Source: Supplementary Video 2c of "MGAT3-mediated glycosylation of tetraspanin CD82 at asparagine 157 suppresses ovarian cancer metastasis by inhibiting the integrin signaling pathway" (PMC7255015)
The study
The authors stably express Flag-tagged CD82, versions lacking particular N-glycosylation sites (asparagine changed to glutamine, such as N157Q), or an empty control vector (MCS) in human ovarian cancer cells, and test adhesion, migration and integrin signalling.

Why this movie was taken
Videos 2a-f belong to a high-content migration assay of stable ES2 cells (MCS, CD82 or N157Q), with or without RGD peptides, which compete with fibronectin for integrin binding. Which of these six conditions is 2c is not stated in the available text or printed in the frames. Cells were serum-starved for 8 h, seeded in 1% serum on fibronectin-coated 24-well plates and monitored for 4 h at 37 °C on an Operetta system. Single panel: cells are grey on black; the imaging mode is not stated. The coloured lines with arrowheads appear to be software cell tracks; the colours are not explained and probably only separate tracks. Frame interval and scale are not given.

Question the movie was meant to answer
How, and how fast, do individual cells move on fibronectin in this condition?

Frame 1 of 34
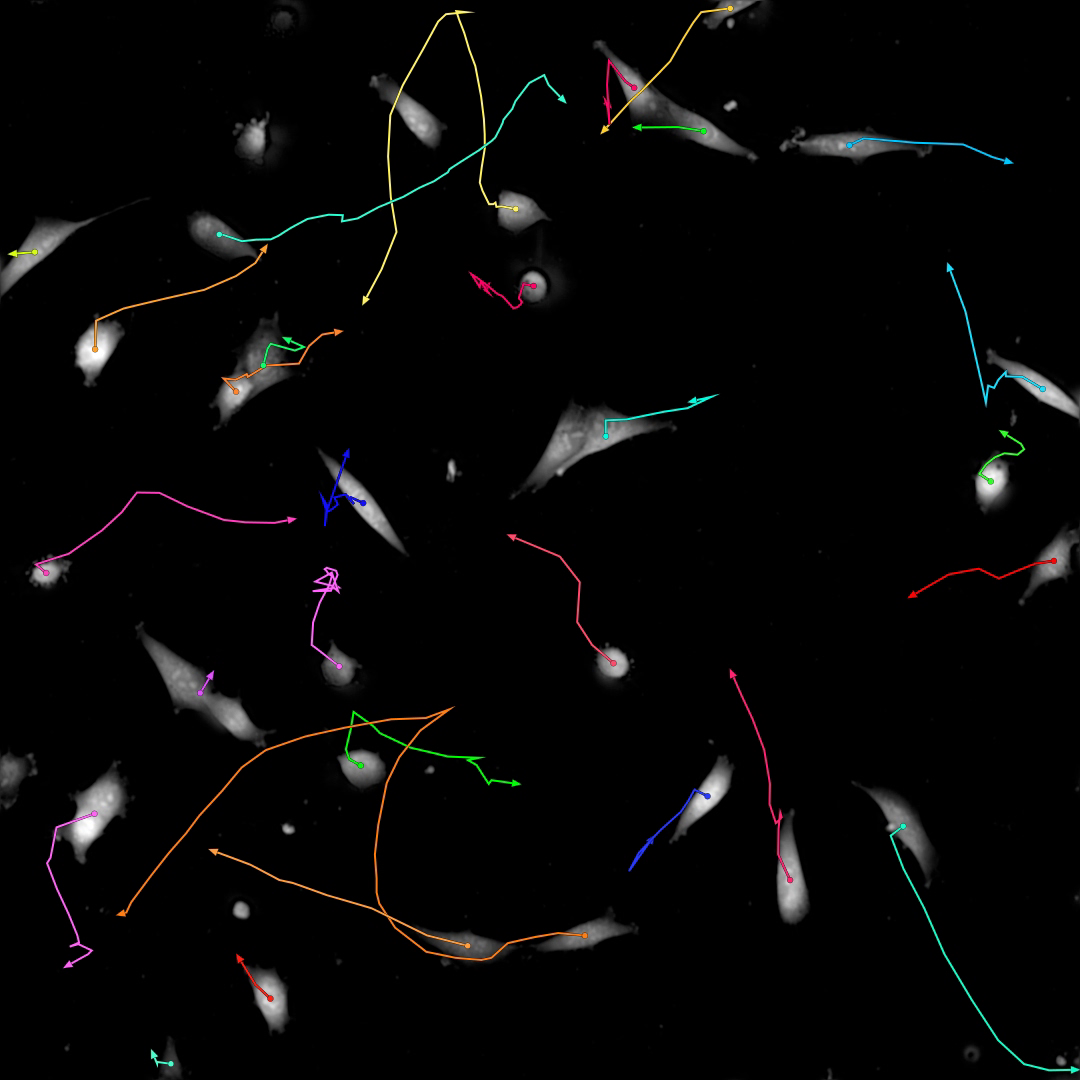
ES2 ovarian cancer cells are crawling alone on fibronectin. Such cells grip the RGD site of fibronectin through integrins, chiefly α5β1. Integrin clusters link to actin and signal through FAK and Src, so that the front protrudes and grips while actomyosin pulls in and releases the rear. In other cells, CD82 restrains this by altering how integrins cluster, traffic and signal, and its N-glycans can tune that effect. RGD peptide would compete for the same integrins. The experiment asks how these changes affect speed and persistence, but this movie's condition is unknown, so its motion cannot be credited to CD82 or RGD.

The population is sparse and unevenly spread. Many cells are already spindle-shaped, with tapered ends or thin tails, so they have adhered and built an axis. Others are still compact or round, and a few have knobbly, bleb-like edges; these are probably late spreaders, though weak adhesion, division or poor health could look the same. Their brightness may simply reflect thickness.

Each track starts at a dot on a cell and already runs into empty substrate, so the lines appear to show whole future paths. They forecast varied behaviour, from long sweeps to tight, tangled wandering, but no movement can be seen yet.

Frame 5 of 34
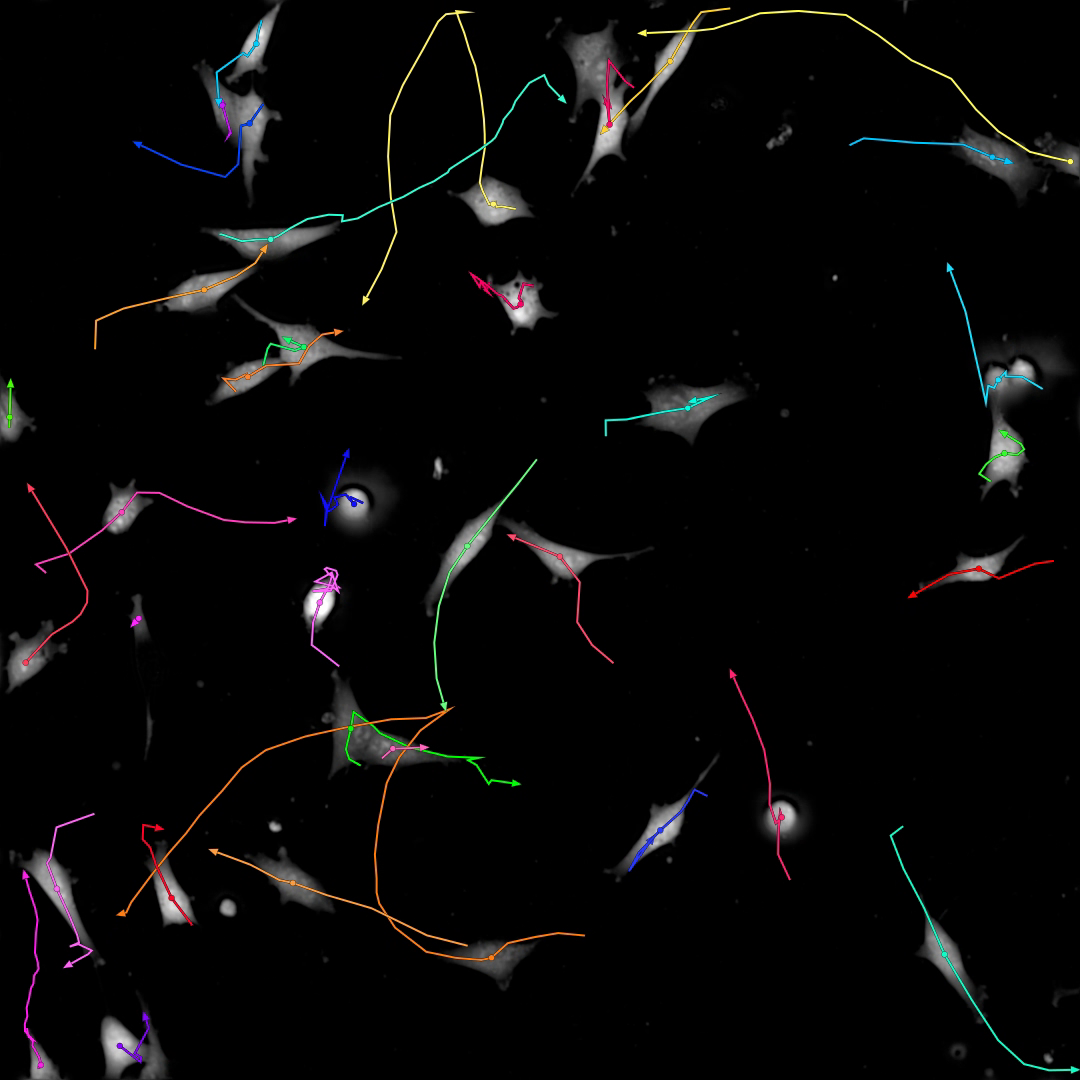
The cells now turn adhesion into travel. The round cell near the centre sends out several protrusions, then keeps one front and a long tail as it moves off, supporting the late-spreader reading. Probably one protrusion wins as integrin-linked Rac activity concentrates there and myosin retracts the rest. The spindle at lower right crawls about a body length almost straight, whereas another once-round cell stays multipolar and barely advances, so spreading alone does not ensure directed motion.

Some cells also stop and divide. The compact cell in the lower left rounds up, shows two dim touching bodies, then is replaced by two touching spread cells, so it was probably entering mitosis rather than spreading late. A cell near the right edge rounds and becomes two adjacent round bodies, and two spindles have just rounded, probably for mitosis too, though detachment is possible.

In a left-hand pair one cell rounds, then both fade, leaving slender tails and a faint cell outline. They may be detaching or dying, but very thin cells can look almost blank in this contrast.

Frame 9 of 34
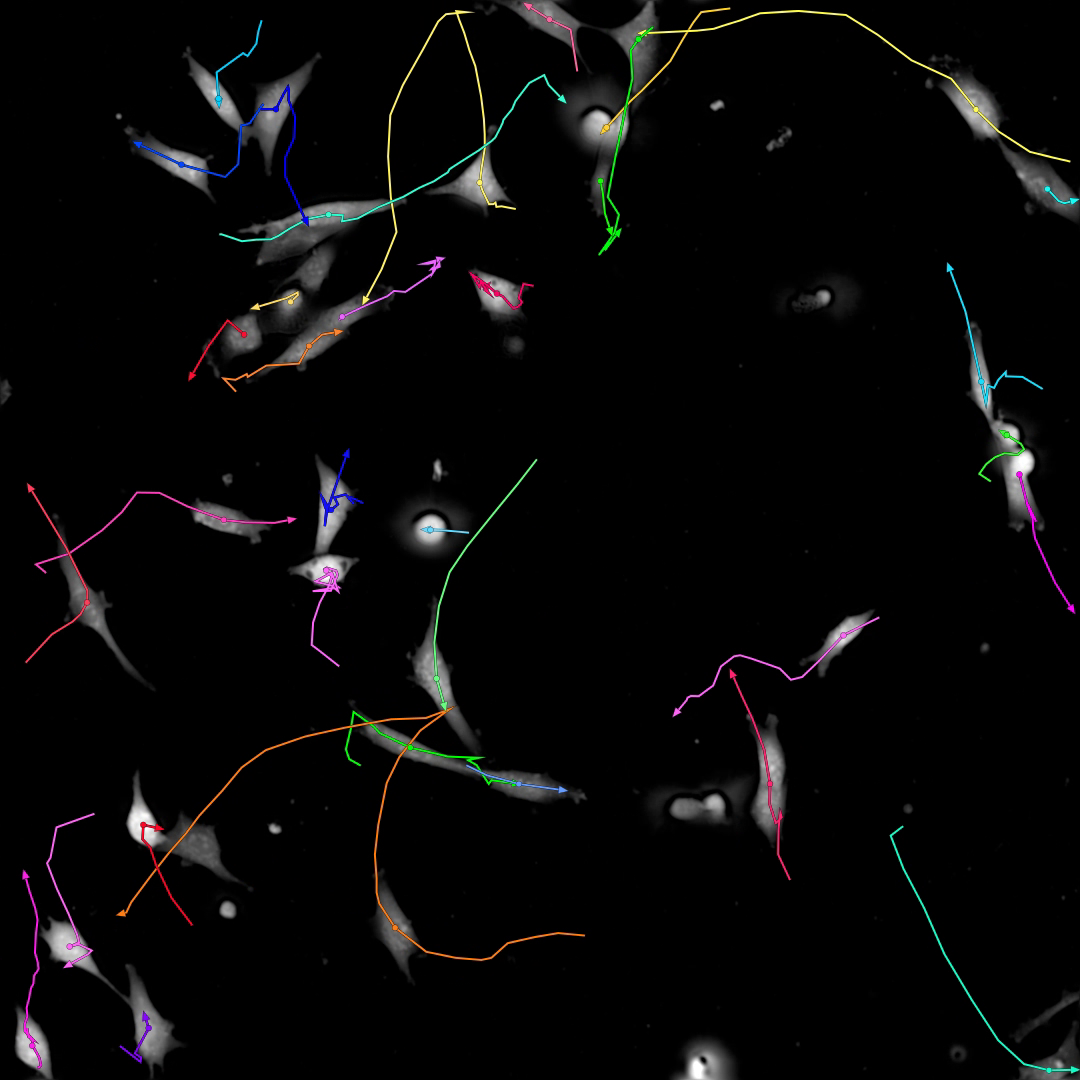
Rounding, cleavage and re-spreading now reshape the population as much as crawling does. At the centre left, two touching cells round and fade, then about four thin, flat cells appear in their place, which fits two divisions. At the right edge the earlier pair elongates, and the cell beside it rounds into two bright bodies. The two spindles that had just rounded each show two touching, dim bodies by frame 7, which fits cytokinesis; both sites then re-spread, though by frame 9 only one clear spindle stands at each. Next to the lower-centre one, another spindle rounds and is two joined round bodies a frame later. In mitosis, integrin adhesions shrink while cortical myosin stiffens the cell; daughters then rebuild adhesions. If the 34 frames span only 4 h, so many divisions would be surprising, so some rounding may be lost grip. At the faded left-hand pair, two linked round bodies appear for one frame and are then gone, and one spread cell near the centre rounds and vanishes; these probably detached.

Crawling continues unevenly. One spindle advances about a body length down its path. Its neighbour touches it, crosses its wake, then rounds up, so contact did not halt it at once; its track breaks there, so per-track distances can understate a cell's travel.

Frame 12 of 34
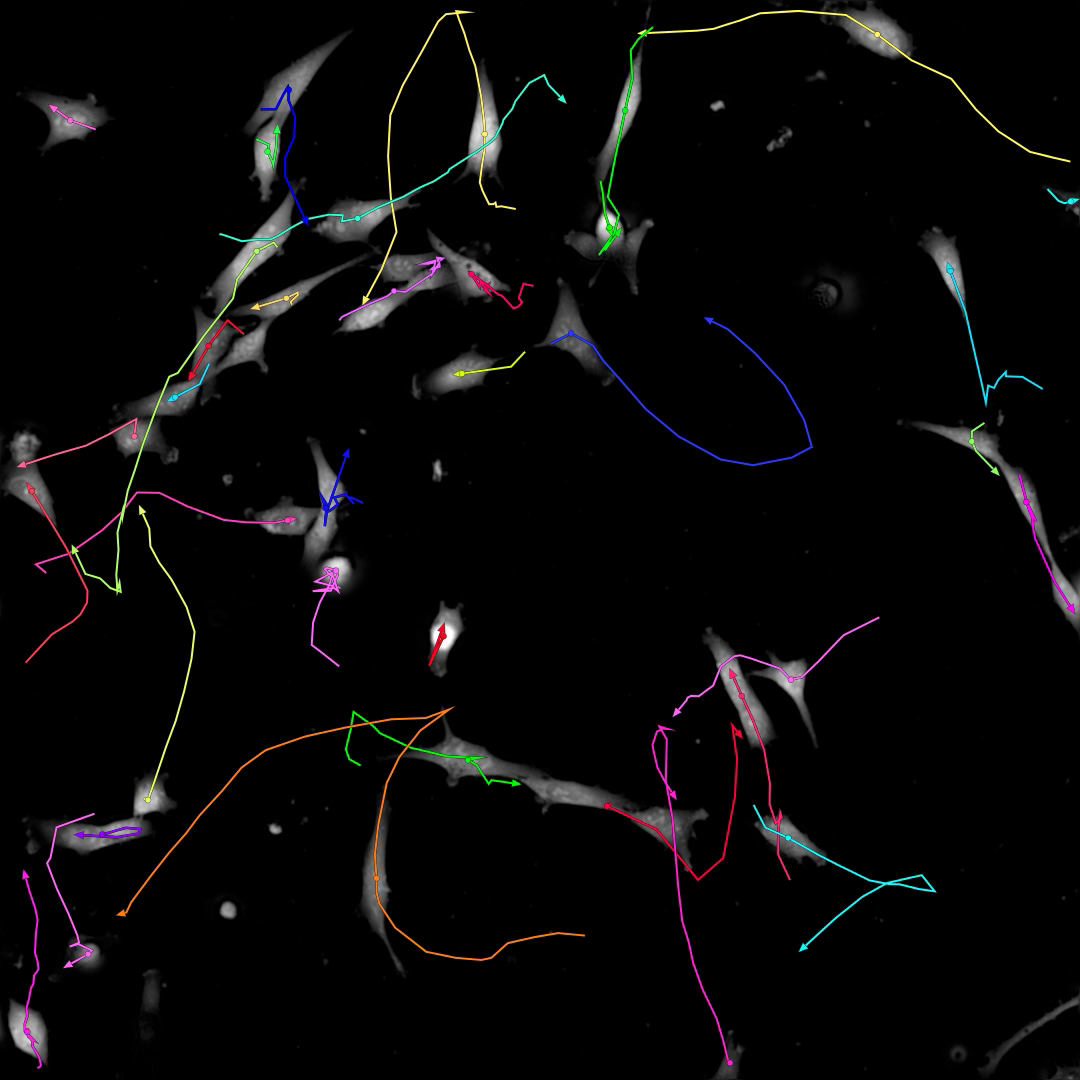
Rounded cells now split and rebuild their grip at several sites. The two round bodies at the right edge lengthen into end-to-end spindles, and a round cell in the upper-left cluster is replaced by two spread cells, both fitting division followed by integrin-based re-spreading. At lower left, three cells round almost together; a frame later two of them are two-lobed and two separate round bodies lie where the third was, which fits three divisions. The upper of these sites then holds spread cells, while at one lower site only a tail and a dim outline show. Thin cells can look almost blank here, so loss is not proven.

Near the centre, a round cell appears on nearly empty substrate; two joined spread cells replace it, then separate in opposite directions. These could be daughters, but some round bodies shift or vanish between frames without a crawling shape, so new cells may also have drifted in and attached. In the lower centre, a round body at the foot of the re-spread spindle becomes a separate spread cell and moves away, perhaps a late second daughter or one of the two joined bodies that lay alongside.

Spread cells keep crawling: the upper-right one covers about a body length, while a centre-left spindle slows after meeting its neighbour. Contact inhibition is possible, though one encounter cannot establish it.

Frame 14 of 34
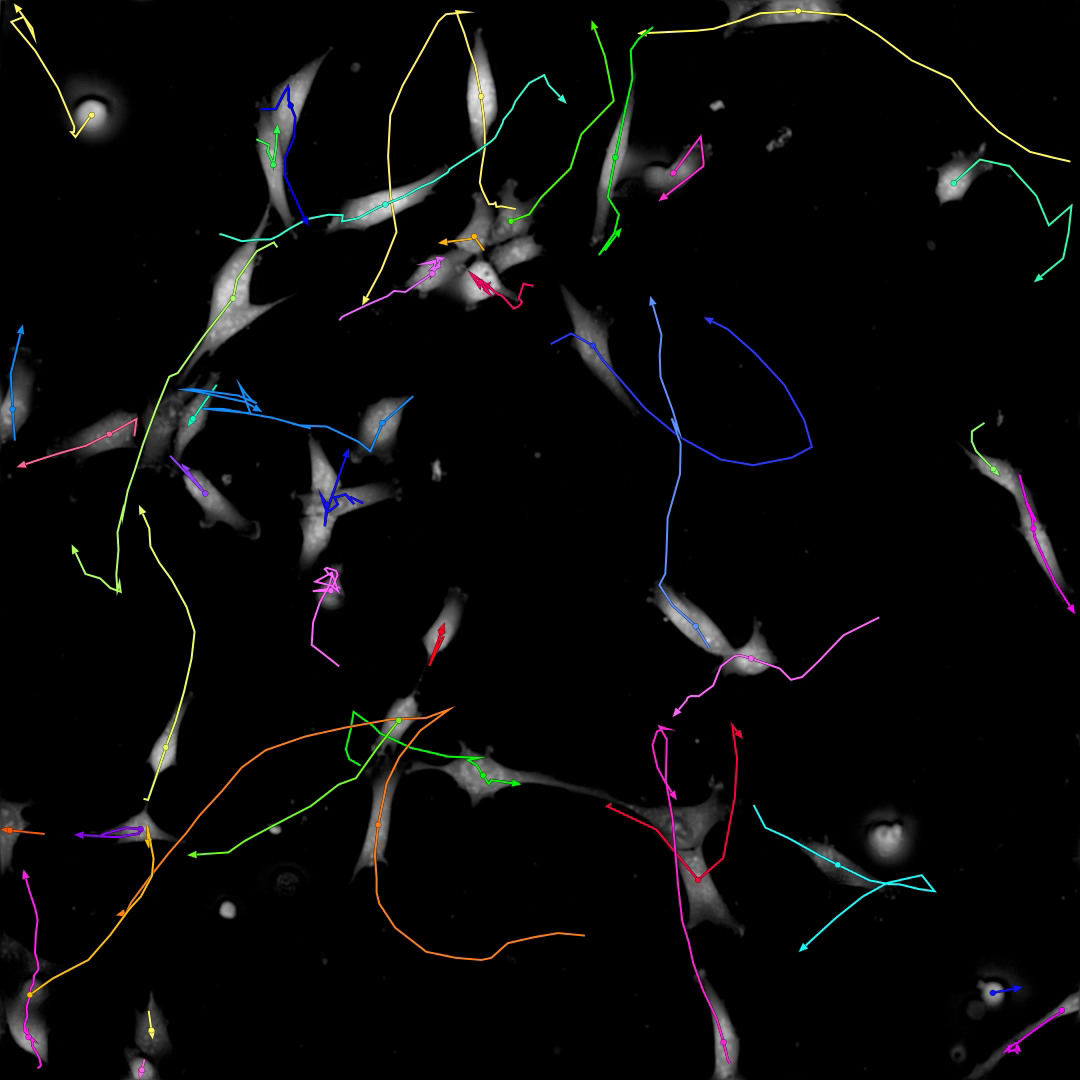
Cells keep crawling through contact, which weakens the contact-inhibition idea. At centre left, a cell touching the left side of a spindle overlaps it in the next frame, then a similar cell body projects from the other side, so it probably crossed over or under its neighbour. Their fronts evidently need not collapse on meeting. In the upper-centre cluster, cells gather until about five touch, though sticking together and chance crowding look alike here.

Rear release is also visible: the three-pointed cell at lower right pulls in its long tail and advances into contact with a spindle, probably as myosin tension breaks rear integrin adhesions.

The bright, compact cell near the centre elongates, then two dimmer cells lie end to end with a faint thread between them. This fits division and re-spreading, but an arriving neighbour is possible. At lower left, the dim outline fills out into a spread cell with a round one touching it, so that site had not lost its cell. A spread cell at upper left rounds within one frame, while a round body appears on bare substrate at lower right, consistent with drifting.

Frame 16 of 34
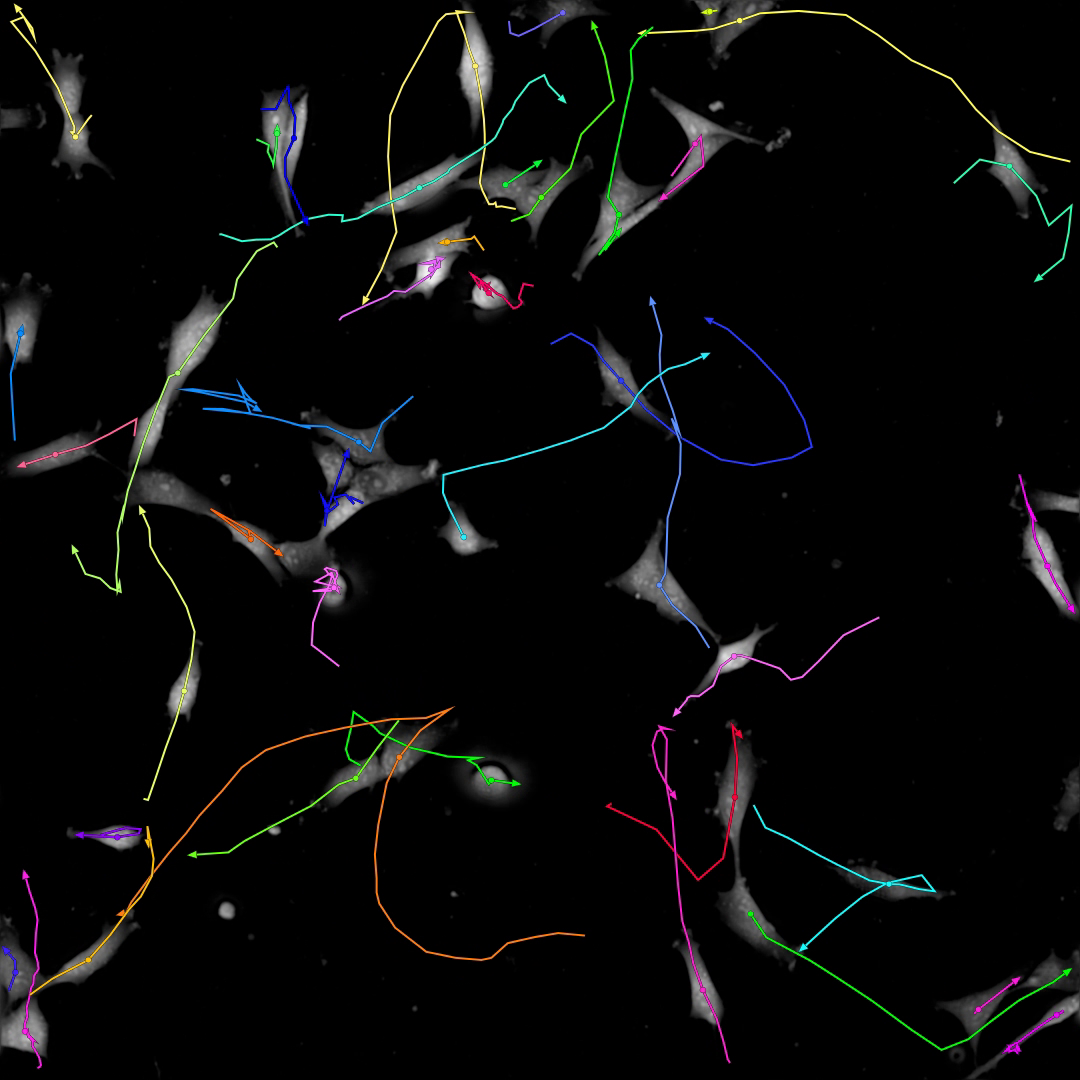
Cell contacts on fibronectin are proving short-lived. The upper-centre cluster breaks up: two cells spread away together, two stay in contact, and one rounds up alone. This favours chance crowding or weak cohesion over durable junctions. At lower right, the two touching cells pull apart in opposite directions, leaving a thin strand between them. Contact may have redirected them, though each could simply have kept crawling. At centre left, other cells close into a new group.

The end-to-end pair near the centre also parts, one cell heading up and the other down-left, which supports division without proving it.

Of the two lower-right round bodies, one vanishes, as expected of a loose cell, while two spread cells replace the other within a frame, fitting division or reattachment. The long-tailed cell keeps its tail for one frame, then is round and tailless in the next. Entry into mitosis or loss of adhesion could each explain this abrupt collapse.

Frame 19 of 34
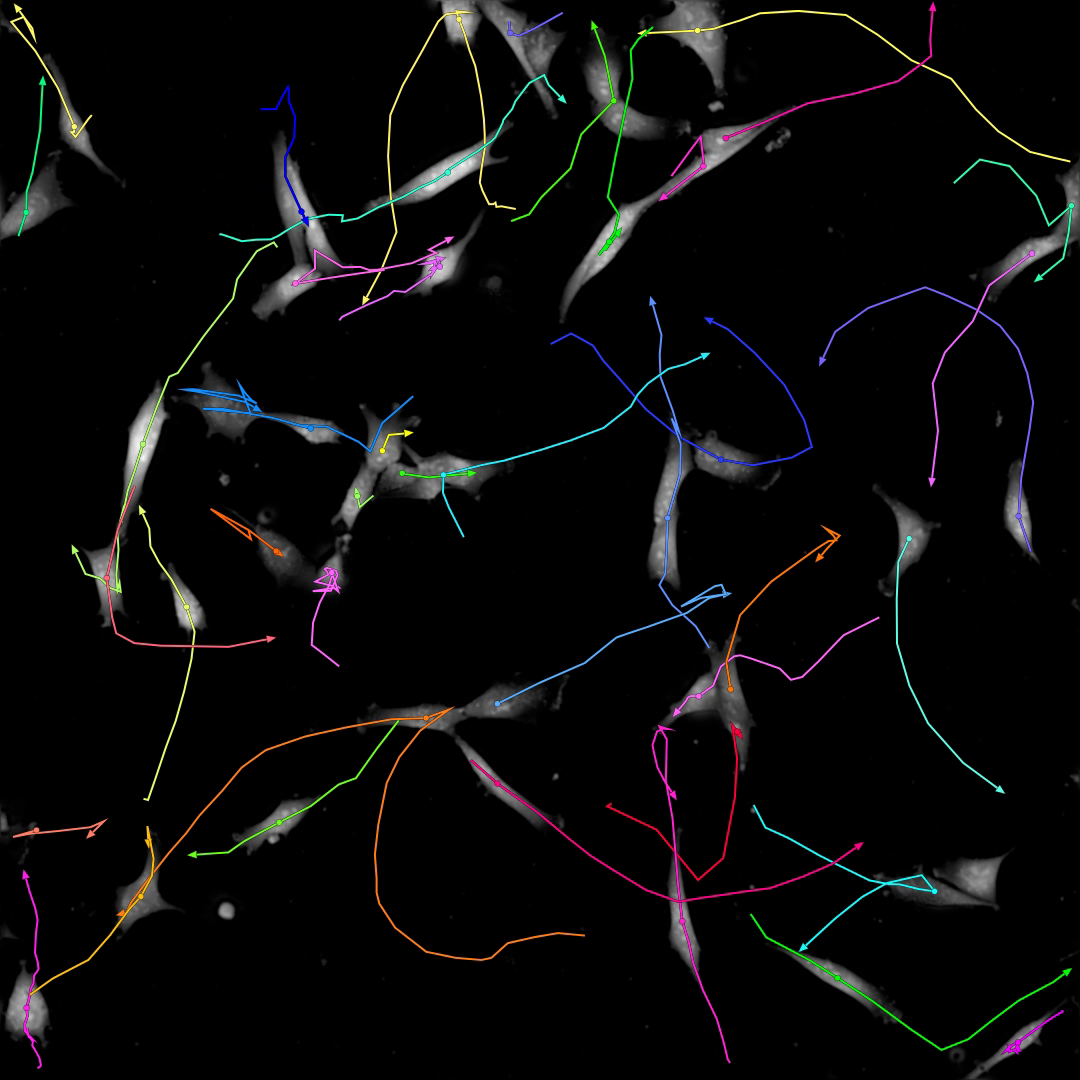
Rounding now shows three outcomes. The round cell in the lower centre becomes two touching round bodies at frame 17, then two spread cells draw apart from the site, the clearest cytokinesis and re-spreading so far; its earlier tail collapse was therefore probably mitotic entry. The round body below the centre-left group re-spreads with no clear second daughter, suggesting it regained grip. The one in the upper centre stays round for two more frames, then leaves only a faint trace, probably having detached, though a cell that is thin or out of focus could look the same.

Contact also has mixed effects. A cell leaving the upper-centre pair elongates leftward, reaches a spindle's tip and then swings down and away. Local loss of Rac activity on contact could cause this, though an independent turn is possible. At centre left, by contrast, one spindle travels closely behind another in the same direction, while the nearby group stretches into a chain that a new cell joins.

The lower-right strand is gone as its two cells keep separating, so that link did not hold them.

